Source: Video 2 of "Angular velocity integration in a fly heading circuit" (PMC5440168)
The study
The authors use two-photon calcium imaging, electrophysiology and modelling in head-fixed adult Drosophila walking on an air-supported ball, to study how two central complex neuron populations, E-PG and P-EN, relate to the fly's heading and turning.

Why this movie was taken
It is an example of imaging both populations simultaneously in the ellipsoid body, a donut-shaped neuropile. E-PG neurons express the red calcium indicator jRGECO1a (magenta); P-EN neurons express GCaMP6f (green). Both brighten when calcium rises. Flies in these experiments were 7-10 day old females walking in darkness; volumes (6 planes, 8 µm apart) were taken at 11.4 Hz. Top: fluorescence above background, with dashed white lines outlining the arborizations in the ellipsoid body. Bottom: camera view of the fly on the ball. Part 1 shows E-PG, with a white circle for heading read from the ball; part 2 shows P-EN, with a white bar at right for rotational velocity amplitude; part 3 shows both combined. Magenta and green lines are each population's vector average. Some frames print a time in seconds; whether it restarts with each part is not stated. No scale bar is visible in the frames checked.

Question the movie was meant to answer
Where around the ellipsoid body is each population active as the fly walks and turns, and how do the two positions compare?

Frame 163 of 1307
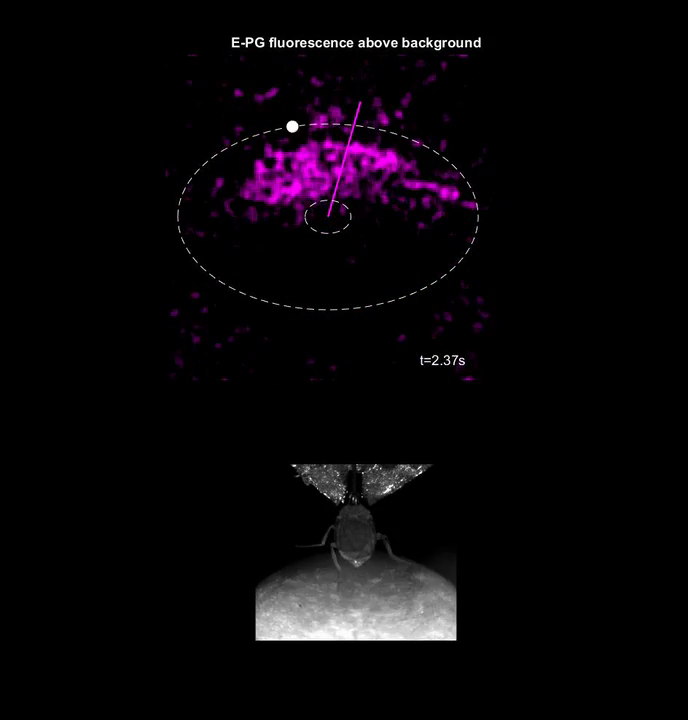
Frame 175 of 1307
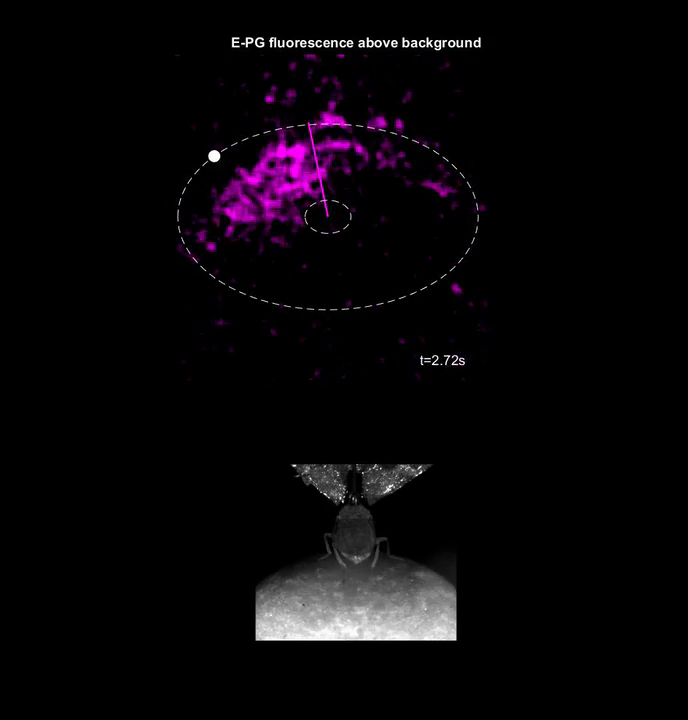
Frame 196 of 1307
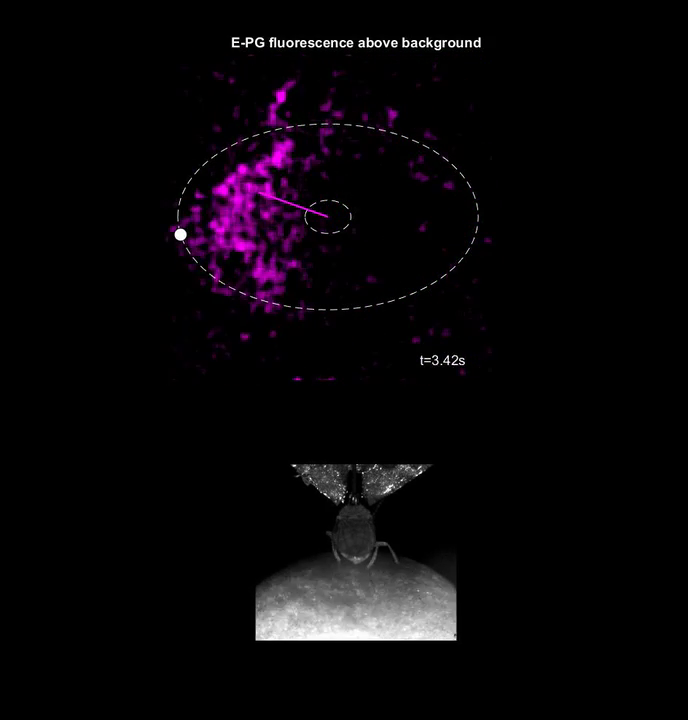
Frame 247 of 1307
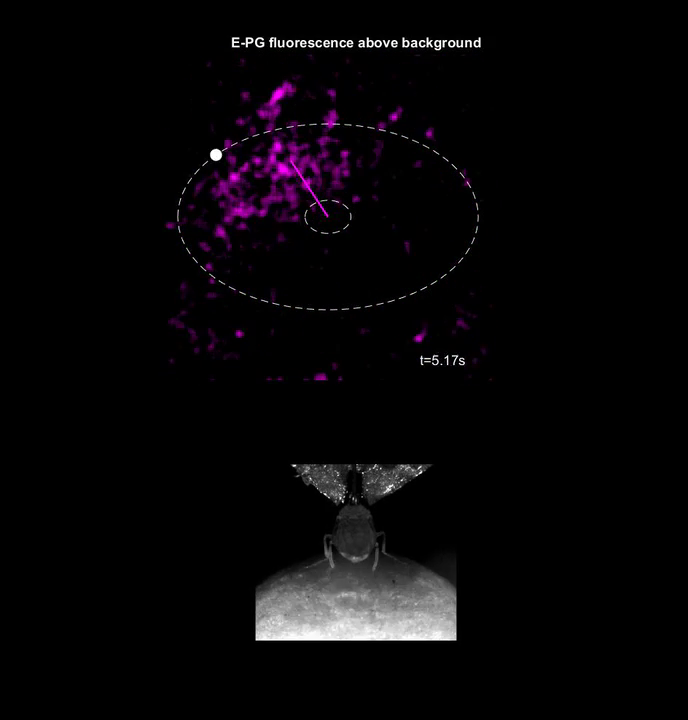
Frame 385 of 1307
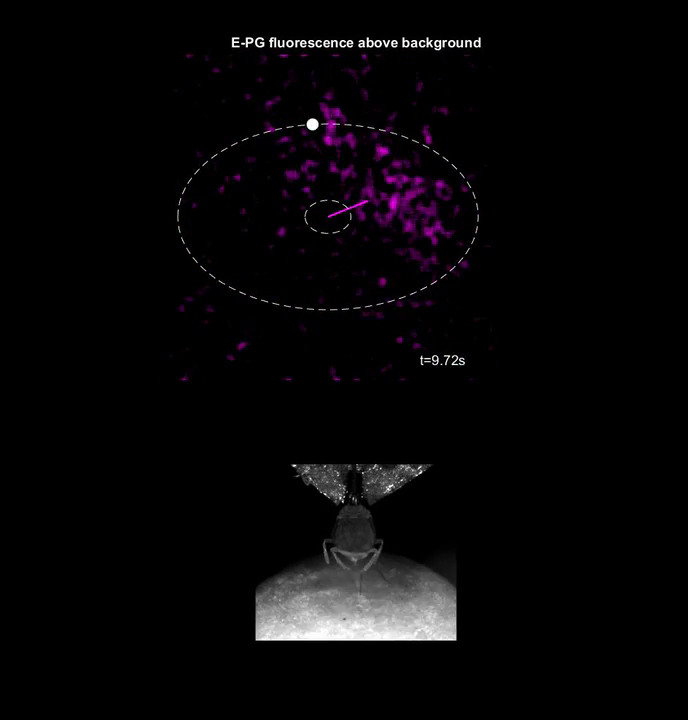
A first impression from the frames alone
The heading map slides away from heading while the fly hardly turns, and most of the slide precedes the bump's collapse. Heading stays near one direction, but the E-PG vector moves from about 125° at 5.17 s to about 100° at 5.61 s and 70° at 6.83 s. A bump is later seen on the opposite lateral side. The slide continues the direction of the preceding reversal. Drift is expected in darkness, but this one is fast (about 50° in 1.7 s), one-directional, and occurs as the jRGECO1a bump thins. This suggests a weak bump is poorly anchored or keeps receiving unbalanced push after the turn. A fading bump over an uneven baseline could also bias the vector, though the later bump confirms displacement.

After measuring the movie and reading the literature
Fly's dim compass slips while barely turning
Once, in one fly walking in the dark, the dimming signal of its main compass cells shifted by roughly 30 to 50 degrees in about a second with little net turning, which most likely is the known drift of the fly compass without visual cues, although a second compass population did not clearly shift with it at that time.

Three things limit this finding. It is one event in one fly. Whether the ball recorded every rotation could not be tested, because three attempts to read rotation from the video failed their own control. And the second population, P-EN, did not clearly move with the first.

Flies in darkness update their compass from their own movements, and errors accumulate. Here heading first makes a real 28-degree turn, which the E-PG bump follows. The bump then keeps going. Between about 5.35 and 6.55 s its vector moves 45 degrees for 1 degree of net heading. Reasonable alternative endpoints give a 27-51 degree mismatch, and starts after 5.5 s give less. Against the steady state before the turn, E-PG is displaced by about 45-60 degrees at 6.4-7.8 s.

The E-PG change is in the pixels and not only in the drawn line. Sectors on the new side roughly double while those on the old side fall to a third, and the step appears in five of five normalisations. Brain motion is too small to produce it, and a fitted indicator lag fails by 63 degrees. Most of the E-PG slide precedes the bump's near-disappearance at 7.8-8.9 s. The vector's extra swing in that gap is mostly noise. The bump later seen on the opposite side also includes a real 55-degree turn.

Other measurements go against a clean reset. When P-EN reappears at 6.75-7.4 s it lies only 14-20 degrees from heading, close to the old map, while E-PG is 54-68 degrees away; the usual P-EN lead explains only part. By 10 s both are displaced. The displaced E-PG bump follows a small turn well at 6.5-7.8 s (gain 0.86) but less well later (about 0.6). Its late position depends on normalisation: three of five agree with a constant offset, two do not. A similar offset change occurred earlier with a bright bump during a fast turn.

The cause is therefore untested. Low signal coincided with the slip, but one coincidence is not a relationship, and P-EN did not lead in the slide direction.

The source paper already reports drift and larger shifts in darkness, and erratic weak bumps under P-EN block. Its two-colour figures and both supplements align data to E-PG, so they do not show offset from heading. Drift across standing periods is usually near zero, and in mice network gain predicts drift dynamics. I read this as an ordinary drift event. The brief disagreement between populations is a lead for the full dataset, not a finding.

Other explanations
(a) Ball slip or unregistered rotation: about 12%, untested. Ball-video yaw failed its control. The |vRot| bar agrees with heading (r=0.87) but shares the tracker. P-EN remaining near heading at 7 s speaks somewhat against it.

(b) E-PG vector biased by a broad or split bump (old part dims, another part brightens) rather than a relocated compass: about 18%. For: P-EN stays at -14 to -20 deg at 6.75-7.4 s; E-PG profile is broad then, and the vector strength dips to 0.57 near 6.1 s. Against: the step in all 5 normalisations and displacement of both populations at 10 s.

(c) Fading bump over a static baseline: about 3% as whole cause. Against: absolute rise of new-side wedges. It explains the 8-9 s swing.

(d) Indicator lag: about 3% as whole cause; it may supply part of the early slide, just after the 28 deg turn. Against: lag model misses by -63 deg.

(e) Shift input other than the visible P-EN signal: about 4%; not excluded.

(f) Brain motion: below 1%. Structure above the ellipse shifts at most 3.4 px, and moving the centre by 25 px changes the vector by at most about 20 deg.

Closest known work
Nearest: PMC5440168 (source; opened). Same: drift and shifts between E-PG PVA and heading in darkness; weak bumps drift under P-EN block. Differs: no single event near zero rotation in an intact fly is described in what I read.

PMC11537979 (opened in passages): E-PG imaging of flies in darkness, drift measured across standing periods, peaked at zero. Differs: standing only, whereas this fly's legs move; no amplitude link in the passages read.

PMC10060160 (opened in passages): mouse head-direction cells; network gain predicts realignment and drift dynamics, drift rises in darkness. Same idea as a poorly anchored weak bump; different species and task.

PMC9286743, PMC5529380: search abstracts only. Seelig & Jayaraman 2015 (cited by the source for dark drift) and PMC8356802 could not be opened.

What is left as new: only that this one shift was fast and step-like, and that P-EN and E-PG disagreed about heading shortly after it. Both rest on 1 event.

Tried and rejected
Ball-video yaw by patch matching and two sphere fits: failed control (r 0.18; R2 0.01; R2 0.03-0.09), so nothing is claimed from them. Lag model and static baseline as whole explanation: rejected. Brain motion: rejected. P-EN leading the slide: not seen. Second slide at 7.8-8.9 s: E-PG vector at noise floor and reverting, although P-EN first looks displaced only after this gap, so a real change there is not excluded. My earlier wording is withdrawn on three points: 'eightfold' brightening (it included the turn; 2.2-fold within the slide), a plateau that survives every normalisation (3 of 5 only), and brain motion as untested.

